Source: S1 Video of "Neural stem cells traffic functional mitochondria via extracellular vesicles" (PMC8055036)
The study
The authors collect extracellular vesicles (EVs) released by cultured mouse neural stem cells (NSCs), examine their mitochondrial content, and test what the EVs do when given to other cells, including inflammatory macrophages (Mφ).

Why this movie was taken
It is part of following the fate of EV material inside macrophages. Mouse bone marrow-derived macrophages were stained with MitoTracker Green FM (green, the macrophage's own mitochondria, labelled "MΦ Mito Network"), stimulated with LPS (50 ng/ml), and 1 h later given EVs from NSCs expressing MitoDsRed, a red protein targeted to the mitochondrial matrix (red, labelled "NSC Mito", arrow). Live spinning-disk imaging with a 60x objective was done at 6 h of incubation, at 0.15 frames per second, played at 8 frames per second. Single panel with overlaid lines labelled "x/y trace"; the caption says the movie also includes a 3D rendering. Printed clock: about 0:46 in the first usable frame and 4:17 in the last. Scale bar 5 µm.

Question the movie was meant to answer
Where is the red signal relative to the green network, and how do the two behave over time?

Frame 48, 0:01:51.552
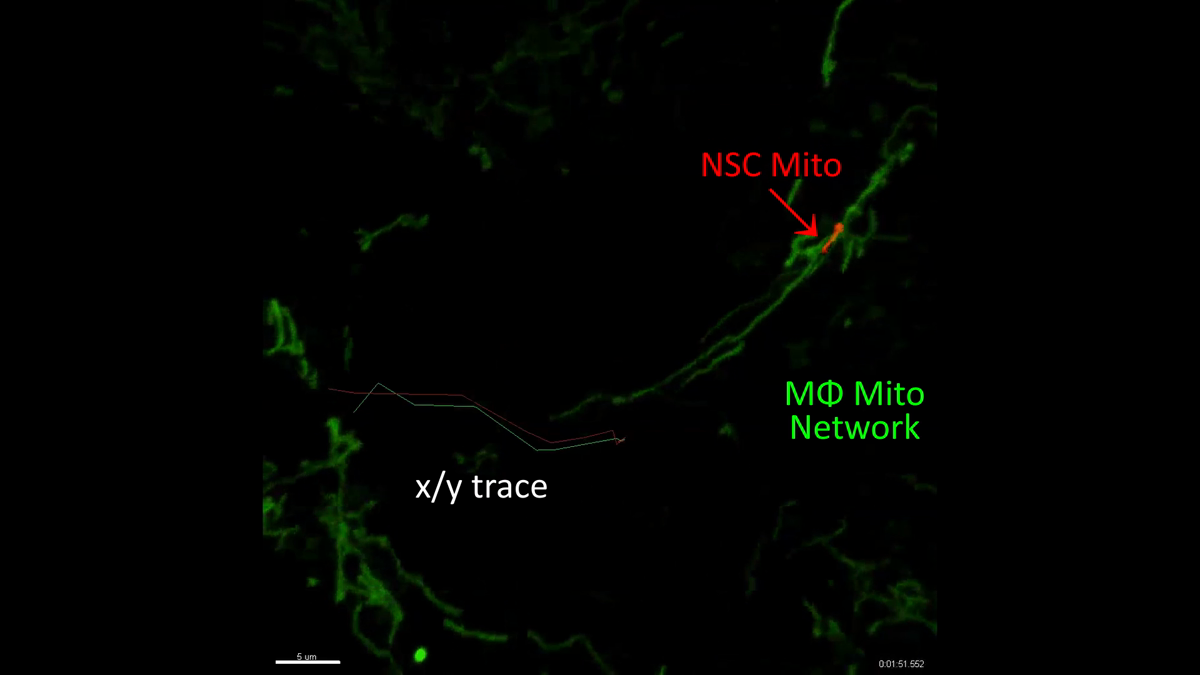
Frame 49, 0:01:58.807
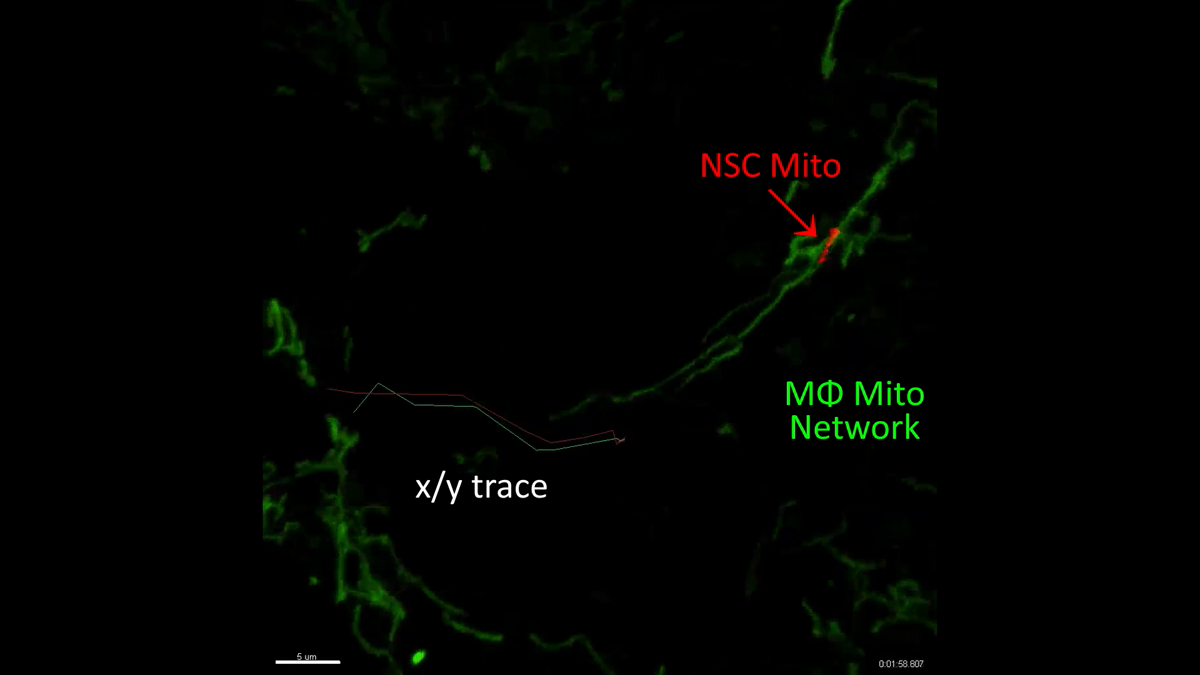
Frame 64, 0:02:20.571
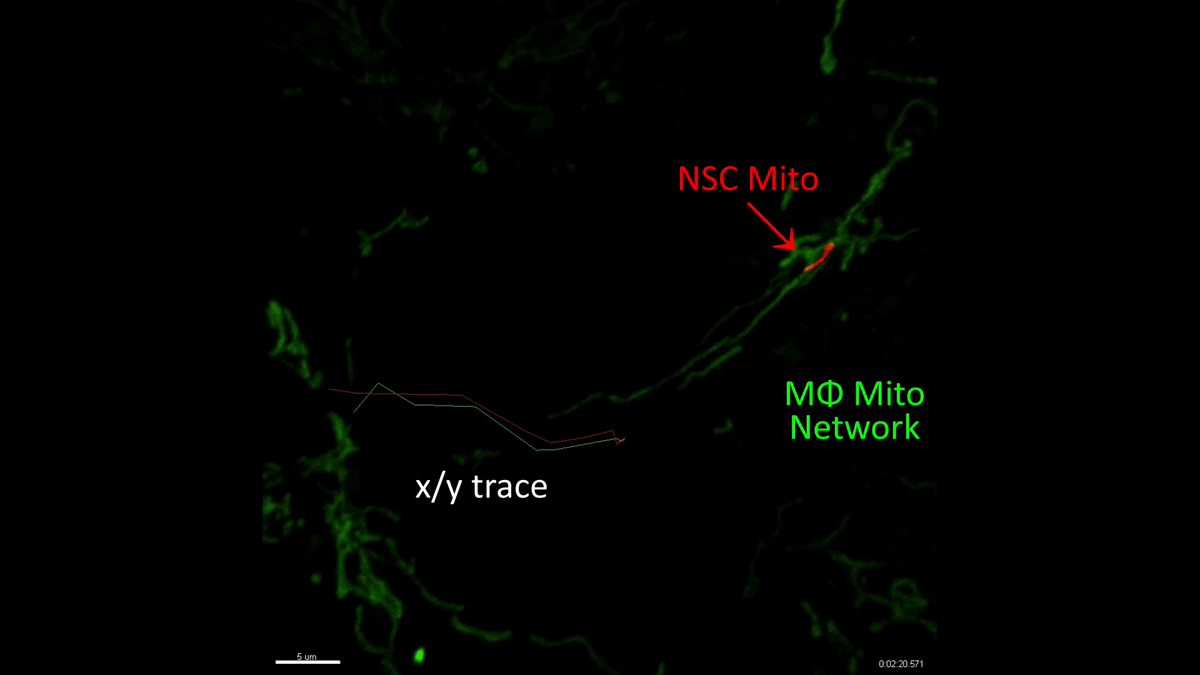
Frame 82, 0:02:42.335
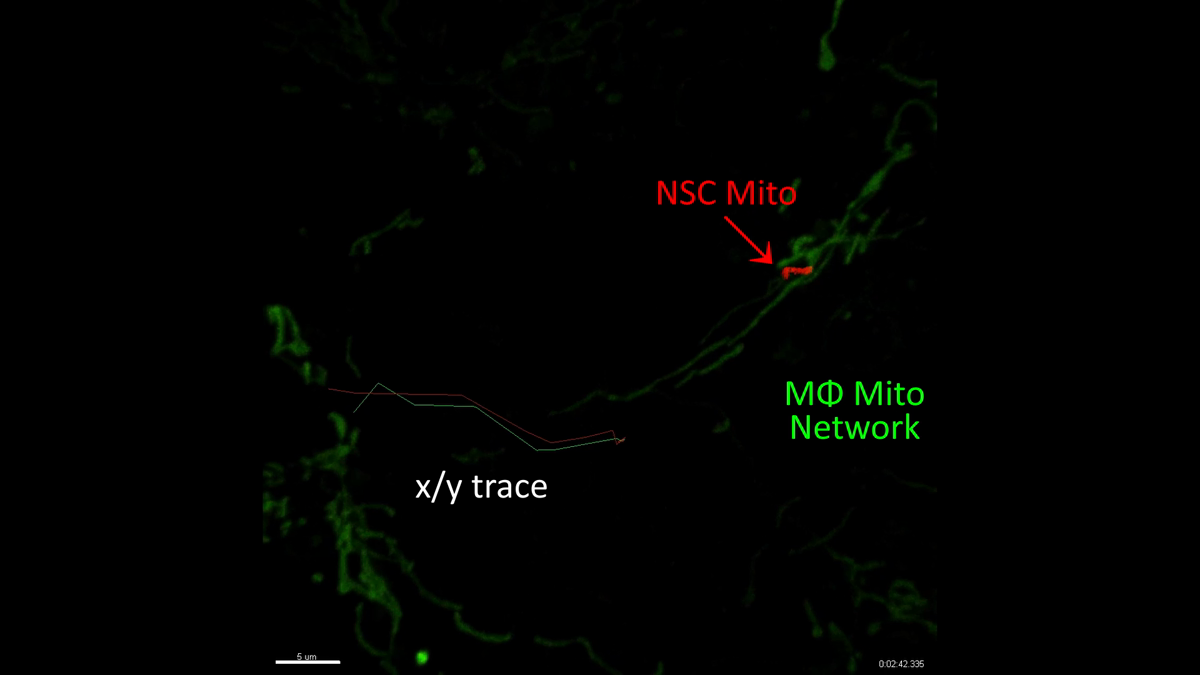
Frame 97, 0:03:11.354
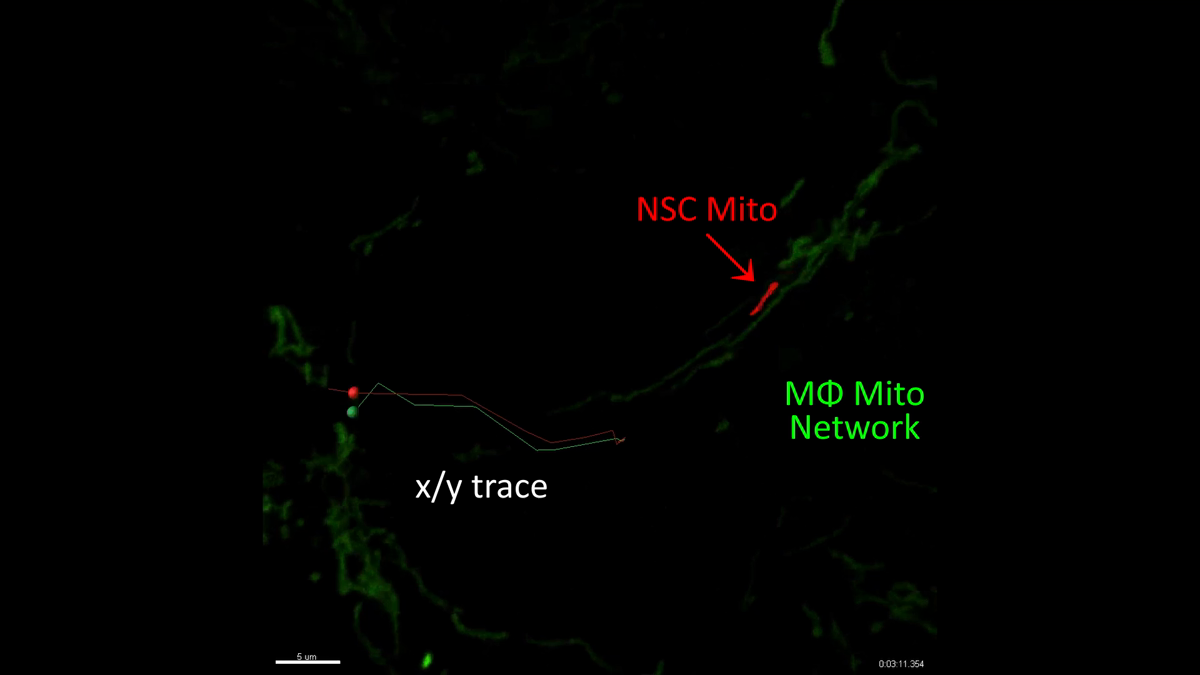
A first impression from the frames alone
The body threads around an apparently fixed corner instead of swinging round as a rigid rod. Seen: the front reaches a point beside the bundle at 2:27 and is bent almost at a right angle by 2:35. The kink then stays at nearly the same place while the leg ahead of it lengthens and the leg behind shortens, until the body is straight again by 3:04. Inference: this is snake-like passage round a local pivot, such as a microtubule crossing, a host mitochondrion or an ER contact, with pulling at the leading tip. A purely passive cargo pushed by cytoplasmic flow should not follow its own tip round a corner. Notes 9 and 10 weighed track switching against compression; a stationary kink would favour track switching and also implies a very flexible body.

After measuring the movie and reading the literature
Transferred red body bends at a near-fixed spot
In one macrophage, a 3 µm red body from stem-cell vesicles stalls, bends almost at a right angle and then mostly slides past the bend, which creeps only about half a micrometre; what makes it turn was not tested.

The question is whether a red, vesicle-derived body in a macrophage rounds a fixed corner like a string. The evidence is one body, one turn and four usable time points, 7.25 s apart, and it is less clean than the first reader wrote.

What stands is that the bend migrates along the body. Two ways of fitting agree: it sits about 30% of the length from the tip, about 20% one step later, then 43% and 52-55%. Over the same time the bend creeps 0.47 µm (0.39 relative to the host bundle), while the rear end travels 1.05 µm and the tip 1.37 µm. When the body straightens, its rear end sits at the original corner. The neighbouring host bundle hardly moves.

What counts against a strictly fixed corner: a fixed-place model beats a bend fixed in the body over all four points (residual 92.0 against 112.6) but ties without the ambiguous hook at frame 81 (76.5 against 75.8), and neither reaches the free fit (72.4 and 57.3). The only other bend tested, at frames 66-71, moves with the body (38.7 fixed in body, 70.7 fixed in place). So near-fixed behaviour is 1 of 2 bends. The leading leg first shortens and then re-aims, so later parts do not simply follow the tip.

The cause is untested. A faint host strand left the corner before the body came, and the body partly overlies it afterwards, but only weakly and not for long. The nearby host mitochondrion is no clue: half of all body pixels lie as close to bright host signal. Track switching is my leading account at 45%, obstacle passage 25%, a carried and relaxing bend 15%, tilt 10%. Pulling from the front is not shown: the rear gains on a deflected front on entry, the tip gains on exit.

The source paper cites the video only for attachment or inclusion. Fig 6, Figs 7, 8 and S4 and the searched reviewer replies show no analysis of motion. A reviewer suspected endosomes; the bend cannot settle that.

Endolysosomes pausing and switching at microtubule crossings are known, as are flexible mitochondria. What remains is one example of an elongated transferred body bending during a turn. Labelled microtubules, faster z-stacks and more bodies are needed.

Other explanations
1. Passage round or buckling against an obstacle (host mitochondrion, ER contact) without a change of track: about 25%. For: shortening and tip draw-back before the turn. Against: leaves on a different line. Not separable here.
2. Bend largely carried by the body and relaxing as it moves: about 15%. For: 66-71 fits it almost perfectly; tie without frame 81. Against: worse with all four points (112.6 v 92.0), fraction shifts 30 to 52%.
3. Tilt, projection or z-stack timing as main cause: about 10%. For: apparent length falls about 10%; no z data. Against: hook persists through a 7 s stall; red sum stable over frames 70-90.
4. Bulk flow or stage drift: about 3%. Against: neighbours move 0.13 µm or less.
5. Rigid rod swinging: about 2% for the kink (angle 65-125 degrees, resid 0.34 µm at 71-75); but most other steps, including 66-71, are fitted within 0.15 µm by a rigid move, so flexibility rests mainly on this episode.
Identity (separate issue): the body could be an endolysosomal tubule carrying DsRed or a host mitochondrion that gained DsRed; not tested by the movie. A reviewer raised the endosome reading.

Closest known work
Nearest opened: PMC5482975: endolysosomes pause, switch or pass at microtubule intersections and reposition round obstacles, with tracks imaged. Same: stall, then leave on another line. Differs: compact vesicles and identified tracks. What is left as new: one example of an elongated, EV-derived DsRed body bending during such a turn.
PMC10008531 (opened): elongated mitochondria are flexible (rod-, smile-, snake-like) and bent by cytoskeletal networks. Same: flexibility. Differs: endogenous organelles; no passage round a corner in passages read.
PMC6013701 (opened): rod-shaped mitochondria shorten in retrograde transport, rear faster than tip. Same: shortening, rear gaining. Differs: no turning in passages read.
PMC4190914 (opened): internalised DsRed2 mitochondria gather near the nucleus; 5 min frames. Differs: too slow for shape.
PMC6579510 and PMC4790857: search abstracts only.

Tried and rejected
Withdrawn: the claim that the 66-71 bend repeats the follow-through (a check shows it is carried). Withdrawn: closeness of the host mitochondrion tip as evidence (a check control). Path-following score from a check: beats a translated-shape null clearly at 18-23, 66-71 and 90-95, but ties or loses in several steps (3-8: 0.47 v 0.34; 119-123: 0.09 v 0.06; 95-99 and 138-142 equal), and cannot tell threading from a rigid turn. Mask-distance model test replaced by intensity fit. Green frame-change detection missed late points, redone from the clock. Left-cell drift in a check was locked to static overlay and discarded. A check drift part crashed. Native pixel size not recovered, so fit SDs are optimistic. No simulation of test power was run.

